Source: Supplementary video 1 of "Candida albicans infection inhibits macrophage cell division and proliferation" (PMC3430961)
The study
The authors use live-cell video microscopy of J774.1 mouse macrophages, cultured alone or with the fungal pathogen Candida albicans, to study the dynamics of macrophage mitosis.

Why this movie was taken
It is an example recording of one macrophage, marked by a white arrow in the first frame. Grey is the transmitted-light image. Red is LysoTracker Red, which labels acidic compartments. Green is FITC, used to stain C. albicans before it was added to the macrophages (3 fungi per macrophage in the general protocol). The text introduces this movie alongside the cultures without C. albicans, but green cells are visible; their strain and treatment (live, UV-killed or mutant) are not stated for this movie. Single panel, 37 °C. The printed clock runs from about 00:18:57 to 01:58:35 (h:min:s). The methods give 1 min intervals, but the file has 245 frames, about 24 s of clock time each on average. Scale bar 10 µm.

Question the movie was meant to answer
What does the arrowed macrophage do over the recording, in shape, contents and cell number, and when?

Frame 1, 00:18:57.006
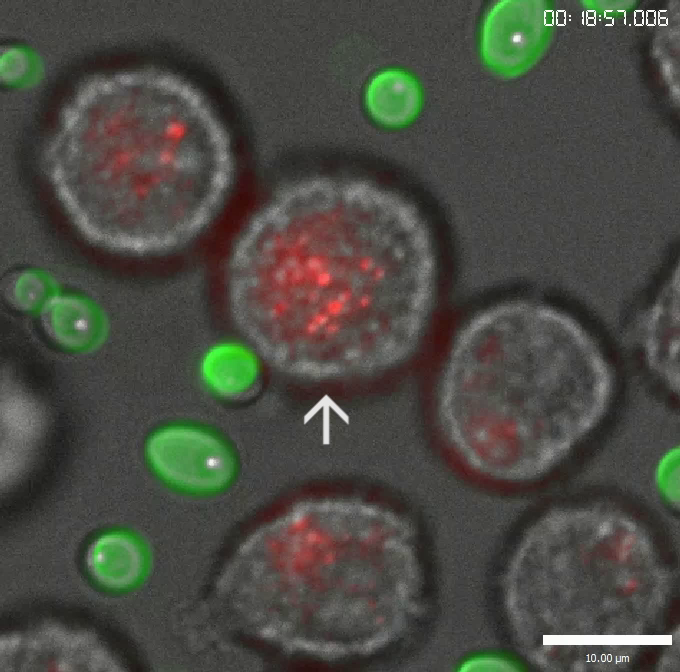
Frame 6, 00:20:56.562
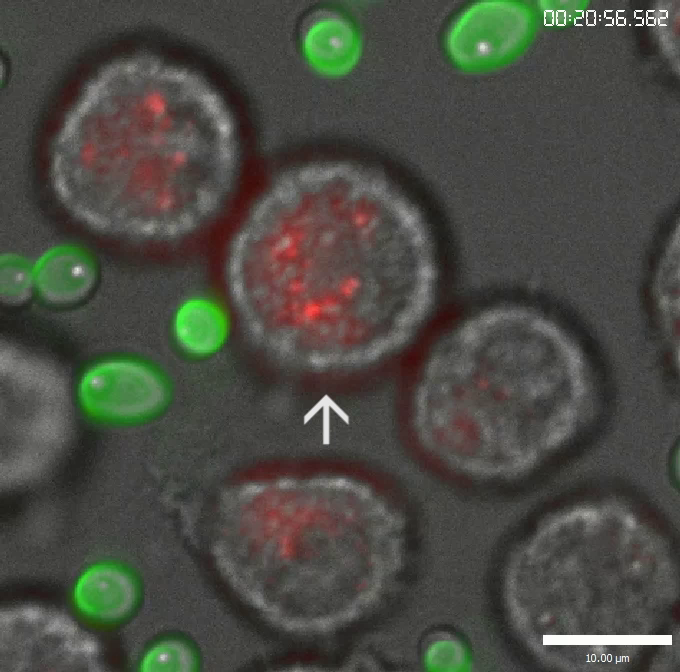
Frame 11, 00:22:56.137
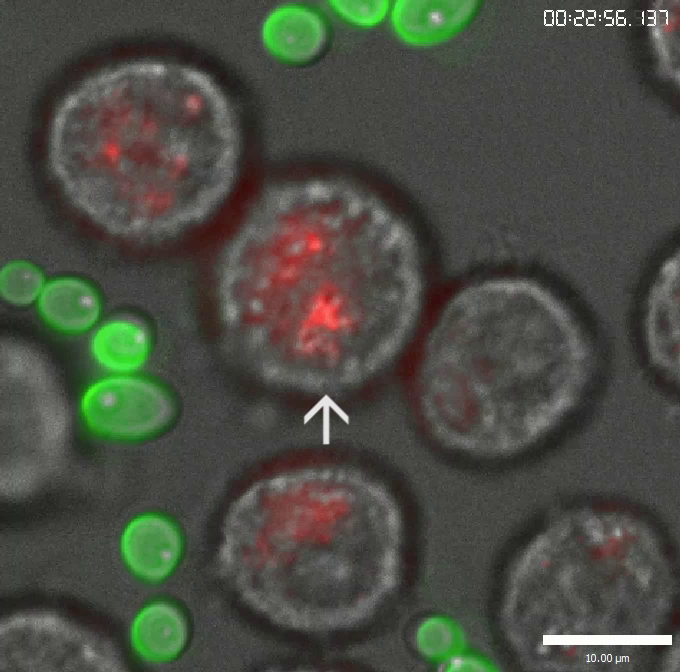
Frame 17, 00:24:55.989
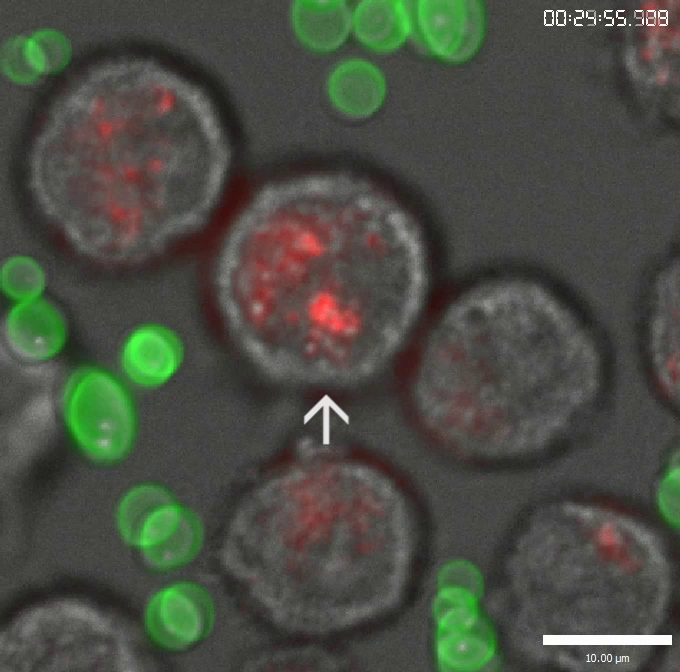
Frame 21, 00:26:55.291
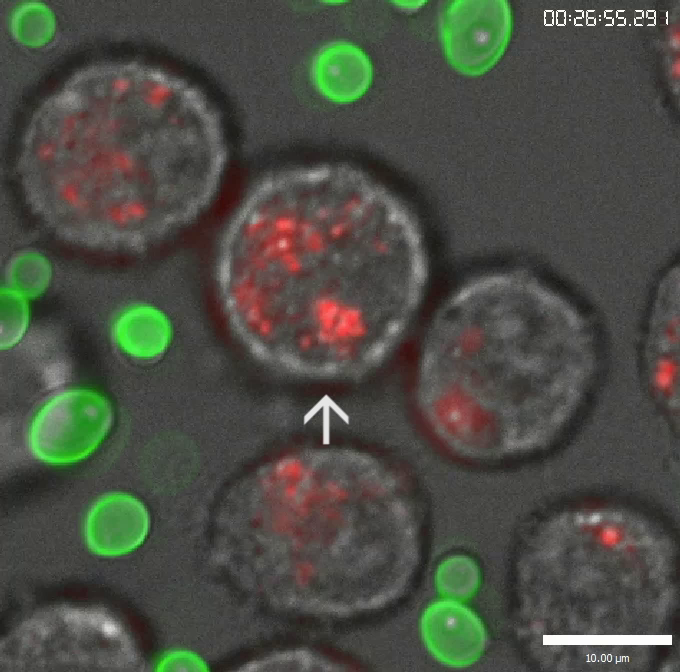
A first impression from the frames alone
Long period of failed contacts, then a cluster of uptakes as fungi germinate. Seen: for roughly the first 48 min of clock time yeasts repeatedly touch or pass several macrophages, and probes capture nothing. Between about 01:07 and 01:45 several macrophages gain ring-like bodies as nearby fungi disappear from outside. FITC-free outgrowths appear from about 00:51. Inference: germination, newly made unstained wall or adhesion may make the fungi capturable. Alternatives are settling, slow macrophage activation or FITC masking wall ligands. Two of the captured yeasts show no clear tube, so a visible germ tube is not strictly required. Uptake is inferred from outlines and is not proven.

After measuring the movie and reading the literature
Macrophages catch fungi only after fungi stop drifting
In one field, no yeast was seen to be eaten for about the first 48 minutes of the movie while the yeasts drifted; then most stopped moving and some sprouted tubes, and six were swallowed within about 35 minutes, but whether sprouting causes this was not tested here and the link is already reported by others.

The deciding tests, killed or yeast-locked fungi and other fields, could not be run: no second movie opens. What follows is one field, and cause is untested.

The first reader's pattern is there. No fungus is seen entering a macrophage between clock 19 and about 66 min, with 6-10 stained fungi in view. Between about 68 and 103 min six are taken in by five macrophages. For one of the six I measured the loss of stain on enclosure, within about 3 min, against a fungus that was never eaten and kept its stain. The other five are judged by eye.

The fungi change between the two periods. The median step falls from 2.39 um per ~2 min (68 steps) to 0.23 um (62 steps), and early motion is mostly unshared. Fungi touching no macrophage also stop. In two of five fungi that I could follow to a stop, an unstained tube is seen first. In three it is not: the round yeast, the lower-left oval, and the large oval held by the left macrophage. A clear tube precedes uptake in three of six captures. One late yeast without a tube stays mobile and uneaten beside a macrophage that had already eaten.

The best reading remains that germination, or an early surface change that comes with it, makes the fungi adhesive and contacts lasting. I put it at about one half. Settling or slow non-specific sticking, and slow macrophage readiness, are not excluded. Two fungi were held about 30 min before being engulfed, so holding alone does not give quick uptake. The narrower idea that new unstained wall exposes ligands hidden by FITC has little support, since the same laboratory found UV-killed, FITC-stained yeasts engulfed fastest after contact.

The source paper is about mitosis and does not report uptake timing; its two available stills do not show it. The pattern is in print elsewhere. In another mouse macrophage line, engulfment rises at germ-tube initiation and yeast-locked strains are barely engulfed (PMC9016338), and germ tubes are known to increase adhesion (PMC7595616). Lewis and colleagues point partly the other way: wild-type yeasts in contact were all eaten, mostly within 15 min, and faster than hyphae (PMC3305454). What this movie adds is a measured fall in fungal motion before capture, in one field.

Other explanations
1. Macrophage readiness (medium change, cool start, slow activation), about 0.2. For: oval c was held about 30 min without uptake, then a cup formed at 75 min, as a late-acting macrophage would do. Against: fungi away from macrophages also stop; one late untubed yeast is not eaten by a macrophage that had eaten (n = 1). Not directly measured.

2. Settling, time-dependent non-specific sticking, or end of thermal currents, about 0.2. For: arrest is field-wide over about frames 77-102 and 3 of 5 arrests lacked a visible tube. Against: fungi are in focus from frame 1; early motion is about 93% not shared; in 2 fungi the tube comes first; a late untubed fungus still moves.

3. FITC masking relieved by new unstained wall, about 0.1, not separable here. For: outgrowths are unstained. Against: with the same FITC protocol Lewis 2012 (PMC3305454) found UV-killed cells, which make no new wall, engulfed fastest after contact (4.2 min).

4. Chance clustering: if captures were random in fungus-time, all six falling in the late ~29% of exposure has p of about 0.001 (rough inference from counts; events are not independent, one field).

5. Focus or bleaching mimicking uptake: excluded for (b) by measurement, unlikely by eye for the others.

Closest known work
Nearest: PMC9016338 (opened by passages). RAW 264.7 with C. albicans: a few early internalisations at 0.5-0.9 h, engulfment increases at germ-tube initiation, yeast-locked mutants 'barely engulfed', filamentous strains engulfed most. Same pattern and similar timing in a population; differs in cell line and labels, and the passages read do not track fungal mobility or single contacts. What is left as new is only the measured fall in fungal motion before capture, in one field.

PMC3305454, Lewis 2012 (opened): same group, cells and FITC protocol. Yeast-locked mutants are engulfed late and 41% of contacting efg1 cells are not internalised, which fits. But wild-type uptake averages 6.7 min, 95% within 15 min, every contacting wild-type yeast is eaten, and yeast forms go in faster than hyphae (5.6 v 10.8 min); this speaks against a need for a tube and against the long waits seen here.

PMC7595616 (opened by passages): germ tubes increase adhesion to plastic, tip as main adhesive region; no macrophages.

PMC4238376 (opened by passages): Candida uptake kinetics; the passages read did not address this.

PMC3430864 and PMC8775328: seen as search results only.

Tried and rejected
Automatic macrophage segmentation by local texture with proximity counts gave poor outlines, so its contact counts were dropped; contacts were judged by eye. No count of contacts per minute is therefore claimed. The first pass failed for memory. Shared flow tested and small. Bleaching tested and rejected. Macrophage activity over time was not measured. Searches for delayed uptake until germination led to PMC9016338.

